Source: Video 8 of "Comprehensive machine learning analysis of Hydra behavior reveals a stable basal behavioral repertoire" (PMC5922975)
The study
The authors film freely behaving Hydra, small freshwater cnidarian polyps with a very deformable body, and build a computer vision pipeline to classify their behavior automatically from motion and shape features.

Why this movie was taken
It is an example of the output of one pre-processing step, not a raw recording. Hydra (AEP strain of Hydra vulgaris) were filmed at 5 Hz in a 3.5 cm petri dish under a dissecting microscope. A program separated the animal from the background, fitted an ellipse to the body column and divided the animal into three regions. White is the tentacle region, yellow the upper body column, red the lower body column, black the background. Colors are computed labels, not fluorescence. Upper and lower body are split at the minor axis of the ellipse. Single panel; printed clock from 0.0 to 599.2 s, so playback is accelerated. No scale bar. Whether this animal was undisturbed or given glutathione (used to induce feeding) is not stated.

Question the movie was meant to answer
How does the program assign the three body regions as the animal moves and changes shape, and how consistent are the assignments over time?

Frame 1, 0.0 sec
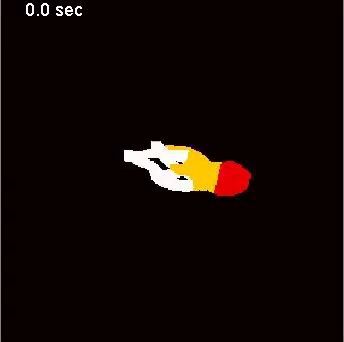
A Hydra polyp is a two-layered tube closed at the foot by an adhesive basal disc and topped by a mouth cone, the hypostome, with a ring of tentacles. From other work, muscle processes run lengthwise in the ectodermal epithelial cells and around the tube in the endodermal ones. Driven by a diffuse nerve net and pulling against the fluid-filled gut, the lengthwise set shortens the animal and the circular set helps lengthen it. Because the body lacks a fixed shape, the test here is whether an ellipse fitted to the column can keep tentacles, upper column and foot-end column apart as these muscles reshape it.

The polyp starts fairly compact: its column is short and stout, the foot-end half is rounded, and the tentacles are bunched forward, beyond the mouth end, rather than spread. This fits a partly contracted animal, though foreshortening could look the same and one frame cannot show whether it is contracting or relaxing. The blunt upper-column projection between the tentacles is probably the hypostome. The thin strip of upper-column label running along one flank toward the tentacles is more likely a tentacle base caught inside the ellipse than real column. The head-to-foot order is otherwise sensible.

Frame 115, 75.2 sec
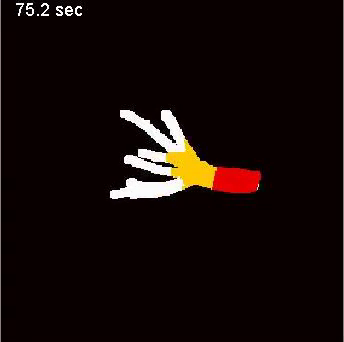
The polyp is relaxing out of its contracted state, with the tentacles first and the column after. The tentacles separate and fan out by about 24 s, and the outermost one on one side keeps swinging away from the axis until about 50 s. The foot-end column stays rounded until roughly 36 s, then draws out into a slim cylinder. Because it narrows as it lengthens, this is real elongation, which tilt alone would not give, and it supports the earlier reading of partial contraction. Probably the lengthwise ectodermal muscle is relaxing while circular endodermal tone squeezes the gut fluid along the axis. The foot end shifts outward while the mouth end barely advances, so the visible tip may not be firmly anchored.

The head-to-foot order of labels holds throughout. The errors are at the edges: a foot-tip sliver outside the ellipse is called tentacle, and near 36 s a strip reaching in among the tentacles, probably a tentacle base or the hypostome, is called upper column.

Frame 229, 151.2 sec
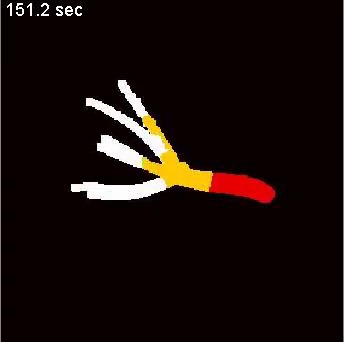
The polyp keeps elongating, and its column now also bends. The column narrows as it lengthens, which again favours real extension over tilt. Until about 126 s most of the gain is at the foot end, which moves outward and curves to one side; after that the foot tip stays nearly still while the mouth end advances. A foothold late in the interval would fit, but a mask cannot show attachment. The bend probably reflects more lengthwise ectodermal tone on the inner side of the curve.

The outermost tentacle on one flank lengthens until about 114 s, then swings back toward the axis. Six tentacles are distinguishable near 126 s; the later broad middle one is two overlapping, not a thickened tentacle.

The upper–lower split stays across mid-column despite the bend. The tentacle boundary is less stable: upper-column label covers one tentacle base near 100 s and by 151 s runs about halfway along the outermost tentacle, clearly not column tissue.

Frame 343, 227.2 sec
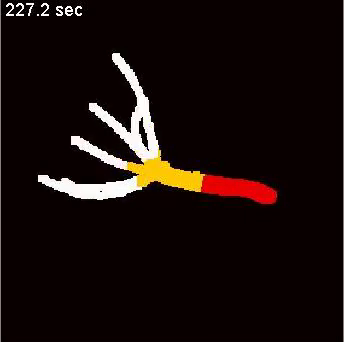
The polyp goes on extending, but now from the head end: the mouth end advances while the foot tip stays almost fixed from 151 to 227 s. This strengthens the case for a basal-disc foothold, although attachment itself is not visible. The column gains roughly a tenth to a sixth in length and narrows slightly, again fitting circular muscle working against gut fluid. The bend near the foot persists.

The tentacles move separately. On one flank, three spread apart by 176 s, close up by 188 s and spread again near 194 and 209 s. On the other flank, at 220–226 s, one tentacle crosses the outermost one, points back toward the foot, then returns to cross it again by 227 s, enclosing a gap; a mask cannot tell contact from overlap. Local ectodermal contraction along each tentacle probably drives this swaying. Nothing shows prey capture or tentacles bending to the mouth.

The upper–lower split tracks the lengthening column. The upper-column label leaves the outermost tentacle by 164 s, covers about half of a middle one at 201–215 s, and returns to the outermost at 209 s (its tip) and 217 s (its base half), so the tentacle boundary follows the ellipse fit rather than anatomy.

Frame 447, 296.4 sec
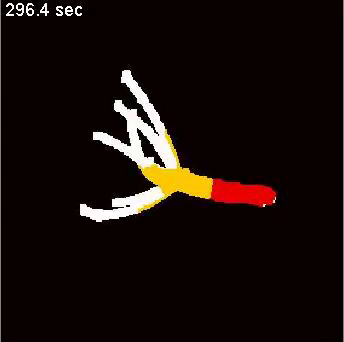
The polyp reverses its long extension abruptly at the end of this interval. Its column holds its length or lengthens slightly until about 294 s, then within 2–3 s loses roughly a fifth and becomes thicker and straighter. Thickening favours real shortening over tilt. The mouth end is pulled back while the foot tip stays put, strengthening the case for basal-disc anchorage. Lengthwise ectodermal muscle is probably contracting, far faster than the earlier slow elongation; in other work, nerve-net bursts drive such contractions (PMC7452734). One partial shortening cannot show whether a full contraction burst has begun.

The tentacles keep moving independently: six separate near 262 s, one swinging out toward the foot before they regroup, and another footward swing follows at 289–294 s. They stay mostly extended as the column shortens, so this is not whole-animal retraction.

The upper–lower split follows the column as it shortens. Upper-column label covers all of the outermost tentacle at 249 s and runs along both edges of paired tentacles at 252 s, and tentacle label recurs at the foot tip, all clearly misassigned.

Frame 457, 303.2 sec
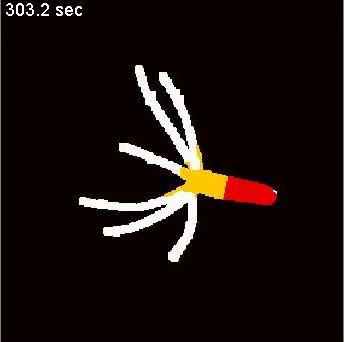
The polyp carries on contracting its column, so the shortening at 296 s was not a brief twitch. The column loses roughly another fifth in about 7 s and becomes slightly stouter. The mouth end is drawn back at a slowing rate while the foot tip stays fixed, again fitting lengthwise ectodermal muscle pulling against an anchored basal disc. Separate contraction pulses cannot be resolved.

The tentacles do not shorten with the column, so retraction remains confined to the body. They spread until six are distinct by about 302 s, three on each flank. One swings out to lie almost at right angles to the column. Drag on a retreating head would leave tentacles trailing forward, so this swing is probably active bending, with stronger contraction on its foot-facing side; column thickening may also help splay them.

The upper–lower boundary moves footward with the shrinking column, keeping its mid-column place rather than marking fixed tissue. Upper-column label still flickers over tentacle bases.

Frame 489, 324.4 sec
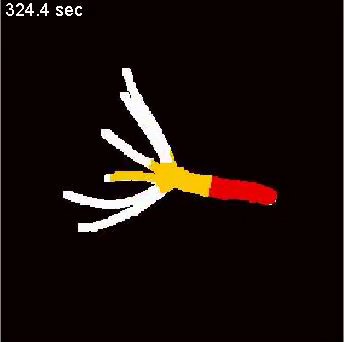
The polyp stops contracting by about 306 s and re-extends, so the column shortening was partial and brief, not the start of a collapse into a ball. By 324 s the column has regained roughly a third in length and thinned slightly, with the mouth end advancing while the foot tip stays put, again fitting basal-disc anchorage. Lengthwise ectodermal muscle is probably relaxing as gut fluid and circular muscle tone restore length. Recovery is faster than the earlier slow elongation.

The tentacle held at right angles straightens by 306 s, then leaves that position by 311 s, when another tentacle lies centrally between the flanks. Tentacles then regroup: two overlap on the foot-side flank at 314–316 s, three separate there at 322 s, and one is central again at 324 s. Their identities cannot be followed, but the quick, uncoordinated shifts favour active bending over drift.

The mid-column split moves headward with re-extension, but upper-column label covers nearly all of the central tentacle at 324 s, probably because it lies along the ellipse's long axis.

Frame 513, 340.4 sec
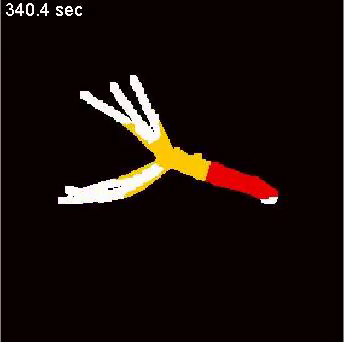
The polyp is still re-extending, though more slowly: its column gains only a little more length, then its head end swings sideways about a nearly fixed foot late in the interval, mostly after 335 s. With no shortening, this is bending rather than another contraction, probably from greater lengthwise ectodermal tone along the flank the head moves toward. The foot-end curve persists, again fitting basal-disc anchorage.

The tentacles sort into two groups. A second middle tentacle separates at 327 s, three tips lie on the opposite flank by 335 s, and by 340 s a wide gap opens beyond the mouth, with three tentacles on one side and an overlapping bundle on the other. The longest tentacle on the side the head swings toward loses apparent length between 338 and 340 s; local contraction or tilting out of the plane could explain this.

The mid-column split stays steady, but upper-column label now spreads into the tentacle bases on both sides, and the foot tip is again called tentacle: a straight ellipse poorly fits a bent column.

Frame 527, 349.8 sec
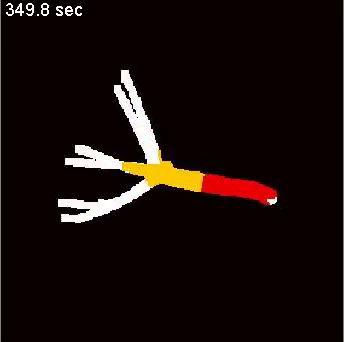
The polyp swings its head end back after about 343 s, undoing the previous sideways bend. The column lengthens only slightly more and the foot tip barely moves, so this is again bending about a probable basal-disc foothold. Lengthwise ectodermal tone has probably become more even between the flanks.

The tentacles regroup from two clusters into three pairs. The one nearest the foot regains apparent length by 343 s, so its earlier loss was brief; relaxation or return to the image plane could explain both. By 346 s, one tentacle beside the gap is gone from its flank and a short, curved stub lies near the mouth. By 348 s, two long tentacles occupy the gap. The stub is probably a tentacle curled or foreshortened in passing; one such moment is not evidence of feeding.

The mid-column split holds. Upper-column label covers the whole stub, then the central pair's base, while largely leaving the outer tentacles, again favouring whatever lies along the ellipse's axis.

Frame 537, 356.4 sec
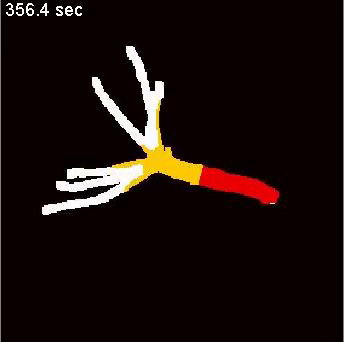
The polyp redeploys its tentacles around a column that keeps nearly the same length. The three pairs become two groups of three on opposite flanks, reopening the gap beyond the mouth. The central pair overlaps at 351 s and splits by 354 s: one probably joins the flank pair, where a thicker outline suggests two overlapping tentacles, while the other swings to the opposite flank by 355 s. Only five are distinct then; a short sixth tip emerges at 356 s, so it was probably hidden behind a neighbour rather than retracted. Opposite movements within seconds favour local ectodermal contraction over drift.

The mouth end tilts slightly toward the flank with the shorter tip while the foot tip stays put, consistent with mild bending about a basal-disc foothold.

The mid-column split holds. At 356 s, however, tentacle label cuts inward between the tentacle bases on one flank, while upper-column label lines the outer edges of both groups, so the tentacle boundary no longer marks one anatomical level.

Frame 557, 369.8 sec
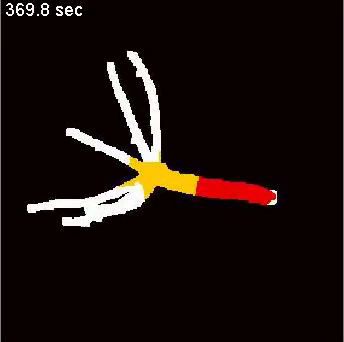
The polyp keeps its column length nearly constant while its tentacles go on rearranging. The short tip swings out toward the foot as a longer tentacle by 359 s, crosses its neighbour at 362 s, and a short tip lies on that neighbour's other side by 363 s. It then probably passes the next tentacle, since a second tip appears farther across the crown at 367 s and only an overlapping bundle remains there by 370 s, though overlaps prevent certain tracking. Because tentacle bases are fixed in the ring, such a sweep probably means one on the near or far face of the crown bent across the others through local ectodermal contraction.

The column tilts toward the bundled flank and its foot-end curve eases while the foot tip barely moves, suggesting more even lengthwise muscle tone about an anchored base.

The mid-column split holds. Tentacle label returns at the foot tip, now as a larger patch, and again cuts inward at the bundle's base.

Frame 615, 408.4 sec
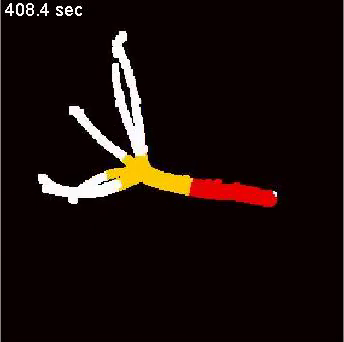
The polyp slowly lengthens again while one tentacle repeatedly circles its crown. The mouth end creeps forward over almost the whole interval, adding roughly a tenth to the column while the foot tip stays put, consistent with a basal-disc anchor. Relaxing lengthwise ectodermal muscle and circular muscle tone probably drive this, but the column does not clearly thin, so a small tilt could contribute.

One tentacle bends back beside the column at 371–373 s, lies along it at 374 s and points footward on the opposite flank at 376 s. It probably then passes among those tentacles, across the mouth side as a stub at 383 s, and is footward on the first flank by 387 s. By 391 s it is hidden, probably crossing the column again, since a stub emerges on the opposite flank at 393 s; a footward tentacle is back on the first flank at 404–407 s. Such a cycle, repeating about every 16 s, favours local ectodermal bending by one tentacle over drift or feeding.

The mid-column split moves headward with the lengthening. The folded tentacle fools the program at 374 s, when its outer part is called lower column and its base upper column. Upper-column label also covers the stub at 383 s.

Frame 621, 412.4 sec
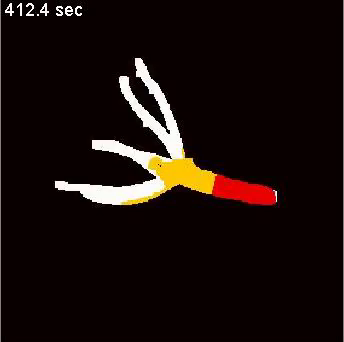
The polyp abruptly contracts its column, ending the slow lengthening. The column holds its length until about 411 s, then loses roughly a quarter by 412 s and becomes stouter, so this is real shortening rather than tilt. The mouth end is pulled back while the foot tip stays put, again fitting an anchored basal disc. The start is about twice as fast as that of the contraction at 294 s, which took 2–3 s to lose as much. Lengthwise ectodermal muscle was probably recruited almost together along the column by a nerve-net pulse or burst. A single step cannot show whether more pulses will follow.

The tentacles are carried back still extended. The paired ones now lean forward, as drag on a retreating head could produce. Before the contraction, the middle tentacle briefly loses apparent length, then two tips lie there by 411 s. The rounded nub near the mouth could be the hypostome or a foreshortened tentacle.

The upper–lower split moves footward with the column. Upper-column label covers the proximal part of one tentacle at 411 s, then edges the thick bundle.

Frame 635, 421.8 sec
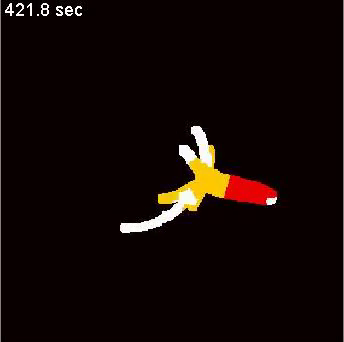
The polyp goes on contracting and now retracts its tentacles too, turning the sudden shortening into a nearly whole-animal contraction, unlike the column-only episode near 300 s. The column loses roughly another quarter, more slowly than in the first jump and nearly all by about 418 s, and thickens while the foot tip stays anchored. It then stays short, so lengthwise ectodermal muscle probably remains active. In other work, repeated nerve-net pulses produce such contraction bursts (PMC8324302), but separate pulses cannot be resolved here.

The tentacles retract later than the column and out of step. Six are visible at 414 s; most shorten markedly between 415 and 422 s, largely after the column is near its shortest, but the outermost one on one flank keeps most of its length. Several shortening together favours muscle contraction over tilting, with local control or delayed recruitment sparing that one. The earlier nub was probably a foreshortened tentacle, since a short one appears nearby at 414 s.

The mid-column split holds, but upper-column label swallows more of the shortened tentacles, and the foot-tip error enlarges.

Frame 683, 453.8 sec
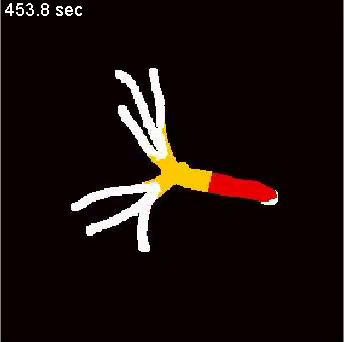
The polyp holds its contraction for about ten seconds, then re-extends far more slowly than it first shortened. The column stays near its shortest until about 432 s, then gains roughly a third in length by 454 s and slims, so this is real elongation, and the mouth end advances while the foot tip stays put, again fitting basal-disc anchorage. About half of the lost length has returned. Lengthwise ectodermal muscle is probably relaxing while circular muscle tone redistributes gut fluid along the axis.

The tentacles recover alongside the column. The three on one flank lengthen steadily from 427 s. On the other, the previously spared tentacle goes on shortening modestly until about 430 s, while its neighbours begin recovering, favouring delayed recruitment over complete sparing, although tilt is possible. The third tentacle there is hidden until about 448 s, then swings footward, leaving six distinct.

The mid-column split moves headward. At 427 s, upper-column label forms a patch partway along a tentacle bundle, cut off from the column; these errors shrink to the bases as the tentacles lengthen. The foot-tip error vanishes, then returns by 443 s.

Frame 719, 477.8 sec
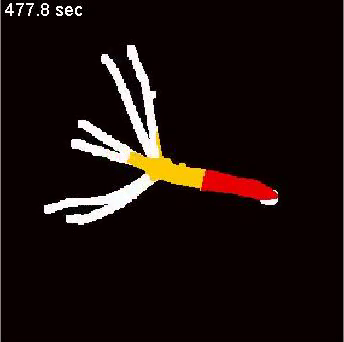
The polyp keeps lengthening while its tentacles rearrange, still recovering from the contraction burst. The column gains roughly a further sixth, mostly by the mouth end creeping forward past a fixed foot tip. It does not clearly thin, so continued relaxation of lengthwise ectodermal muscle is likely, but some tilt could contribute.

The crown twice changes from two groups of three to a spread with tentacles in the gap beyond the mouth. By 458 s the footward tentacle leaves its flank and one appears in the gap. By 466 s this reverses, with a tentacle footward on that flank again, and by 474 s it recurs, leaving three pairs. Probably the same tentacle swings across the crown by local bending, although head rotation could contribute. The return after about 16 s matches the spacing of the footward swings before the contraction. A small side tip recurs on the outermost tentacle of the opposite flank; an overlapped extra tentacle or an outline error could explain it.

The mid-column split follows the lengthening, but upper-column label covers nearly half the gap tentacle at 462 s, again when it lies along the ellipse's axis. The foot-tip error persists.

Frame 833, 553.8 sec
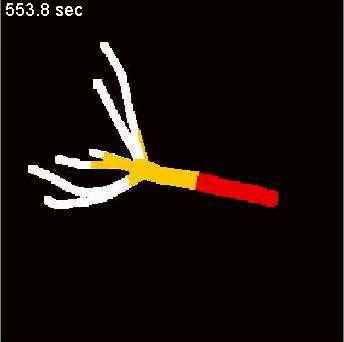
The polyp completes its slow recovery from the contraction burst. Its column gains roughly another tenth, regaining its pre-contraction length by about 520 s, and its foot-end curve straightens by 554 s. The mouth end advances past a fixed foot tip, consistent with relaxing, more even lengthwise ectodermal muscle acting about an anchored basal disc.

One tentacle is far more mobile than the rest. It probably points footward on one flank at 485 s, lies in the middle at 490 s, and is footward on the first flank again at 500 s. A tentacle then points toward the foot on the opposite flank at 513–516 s and is footward on the first flank at 528 s; it folds along the column at 532–535 s and emerges on the opposite flank at 537 s, where it joins the others by 540 s. The other five keep roughly their places, so this is probably one tentacle bending by local contraction, rather than head rotation. Six are accounted for without the earlier side tip, favouring an outline error there.

The mid-column split holds. The foot-tip error vanishes by 528 s, but upper-column label covers most of the tentacle folded over the column at 534–535 s and much of two short, axis-aligned tentacles at 554 s.

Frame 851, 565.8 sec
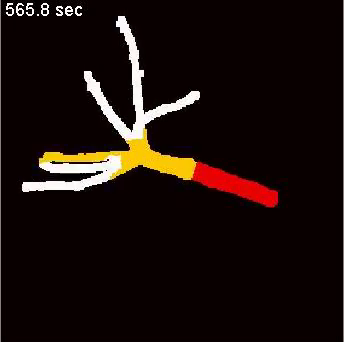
The polyp sweeps one tentacle across the crown while its head end tilts toward the same flank. One of the two short middle tentacles is drawn out to full length by 556 s but becomes a stub by 559 s. By 562 s only a bump on a neighbouring tentacle marks where it may lie; a short tip then emerges on that flank's foot side at 564 s and lengthens backward by 566 s. This is probably the mobile tentacle again, bent by local ectodermal contraction, though overlap hides the crossing. The other middle tentacle apparently swings to the opposite group, keeping six.

The column lengthens by only about a twentieth and the foot tip stays put, so the tilt, mostly after 559 s, is bending about a probable basal-disc foothold.

The mid-column split holds. At 566 s, upper-column label covers an entire tentacle beside a nearly parallel one. That tentacle departs from the column's axis, so axis alignment alone does not explain these errors; the close pair may be mistaken for thicker tissue.

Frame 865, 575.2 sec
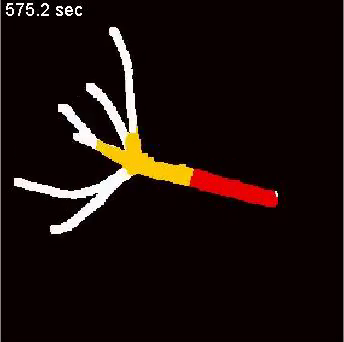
The polyp reverses its last tentacle sweep and spreads its crown again. The footward tentacle holds until 567 s, curls across its long neighbour to form a loop by 570 s, and has left that side by 572 s. With its base fixed in the ring, this is probably bending by local ectodermal contraction. Three tips then cluster mid-crown, and a thickened outer tentacle on the opposite flank splits into two by 574 s, so at least one other tentacle probably joined that flank. Overlap hides which. By 575 s, five tentacles and a short side tip are visible; the tip is probably the sixth, partly hidden.

The head end swings partly back about a fixed foot tip with little length change, suggesting more even lengthwise muscle tone and continued basal-disc anchorage.

The mid-column split holds. Upper-column label leaves the close pair but covers about a third of the single long tentacle at 572 s, so the earlier close-pair explanation is insufficient.

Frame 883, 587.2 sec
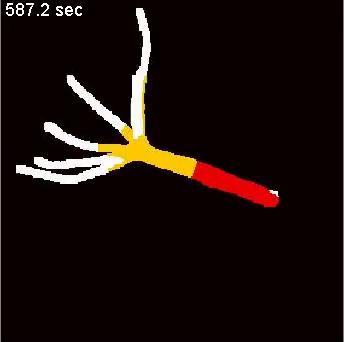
The polyp reshuffles its tentacles within seconds, then bends its column without clearly changing its length. Six tentacles separate by 578 s, confirming that the earlier side tip was the sixth, partly hidden. They gather by 580 s into an overlapping outer pair, one short middle tentacle and a thick bundle on the opposite flank. The middle one has lost about half its apparent length by 579 s, with a long tentacle there again by 583 s, and six fan out by 586 s. Such quick, reversible changes beside an unchanged column favour local ectodermal contraction within tentacles, although tilt could mimic shortening. By 587 s, a short tentacle probably overlaps the outermost one, whose lower half is thickened.

Mostly after 583 s, the head end swings toward that outer tentacle about a fixed foot tip, probably through greater lengthwise muscle tone on that flank.

The mid-column split holds. Upper-column label again edges overlapped tentacles and covers two middle bases, while the foot-tip error disappears and returns.

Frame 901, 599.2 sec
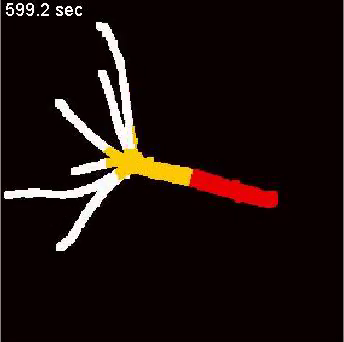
The polyp ends the recording with its crown spread and its head end swinging back. The head tilts slightly further toward the outermost tentacle until about 591 s, then returns from about 593 s to the end, about a nearly fixed foot. The column straightens without clearly changing length, suggesting more even lengthwise muscle tone between the flanks.

The short tentacle suspected of overlapping the outermost one is confirmed: its tip emerges on the foot side, making a fork by 591 s, then lies on the mouth side by 594 s and near the next tentacle by 595 s. Meanwhile a middle tentacle loses much of its apparent length by 588 s, and a longer one occupies that region by 595 s. By 599 s a tentacle swings footward from the opposite group, leaving six distinct. Local ectodermal contraction probably drives these separate movements, although tilt could mimic shortening.

The mid-column split holds to the end, making it the most consistent boundary. Upper-column label forms a detached patch along merged tentacles at 591 s and covers over a third of the outermost at 595 s, so the tentacle boundary remains unreliable.

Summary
A Hydra polyp reshapes its body by setting lengthwise ectodermal muscle against circular endodermal muscle and gut fluid. A diffuse nerve net coordinates this, as known from other work; here only outlines are visible.

The polyp began compact (0 s) and lengthened slowly for nearly five minutes. From about 126 s the foot tip stayed nearly fixed, so later length changes came mainly from the mouth end, consistent with basal-disc anchorage. At about 294 s the column began to contract, losing roughly two-fifths of its length by 306 s with the tentacles still extended. It began re-extending at once and was close to its earlier length by about 370 s.

A second contraction began abruptly at about 411 s. The column again lost roughly two-fifths, almost all by 418 s; most tentacles then retracted by 422 s. It stayed short until about 432 s. Recovery was slow: about half of the lost length returned by 454 s and all by about 520 s, and by 575 s the column was at its longest in the movie. Meanwhile the head end swung from side to side and tentacles bent independently. No feeding was visible.

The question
The movie answers this partly. The program kept the head-to-foot order of the body, and the upper–lower split stayed near mid-column during elongation, bending and contraction (0, 303.2, 369.8, 477.8 and 599.2 s). This stability is partly built in: the minor axis halves the ellipse, so the boundary moves with column length and marks no fixed tissue.

The tentacle boundary was unreliable. Upper-column label ran onto tentacles (151, 249, 324, 566 s) and still covered tentacle bases at 599.2 s. A tentacle folded against the column was taken for column at 534–535 s, and at 374 s part of it was even called lower column. Tentacle label recurred at the foot tip (303.2, 369.8, 477.8 s), often when the column was bent. Without the raw images or hand-drawn labels, accuracy cannot be measured.

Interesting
1. The column contracted by a similar amount twice, but only the second time did most tentacles retract, after the column, and the short state last. This could mean separate recruitment of column and tentacle muscle, or a stronger second burst; other work finds tentacle pulses distinct from whole-body bursts (PMC8324302). Confidence is high for the difference, low for the cause. Calcium imaging of neurons and epithelial muscle over many contractions would test this.

2. One outer tentacle stayed near full length while others retracted (415–422 s), then shortened modestly until about 430 s. This suggests delayed or weaker local recruitment. Confidence is moderate, since tilt could mimic it. Two-view imaging with calcium reporters in each tentacle would help.

3. One tentacle probably circled or swept across the crown repeatedly, twice passing over or behind the column before the second contraction (371–376, 390–393 s) and once after (532–537 s). It was footward on the same flank near 372, 387, 405, 451, 467, 485 and 499 s, about 14–18 s apart on either side of the second contraction. This could be a local pacemaker in that tentacle or a response to a local stimulus. Confidence is moderate for the rhythm, lower for its being one tentacle, because overlap hides identity. Marking single tentacles and filming in three dimensions, with and without local touch, would distinguish these.

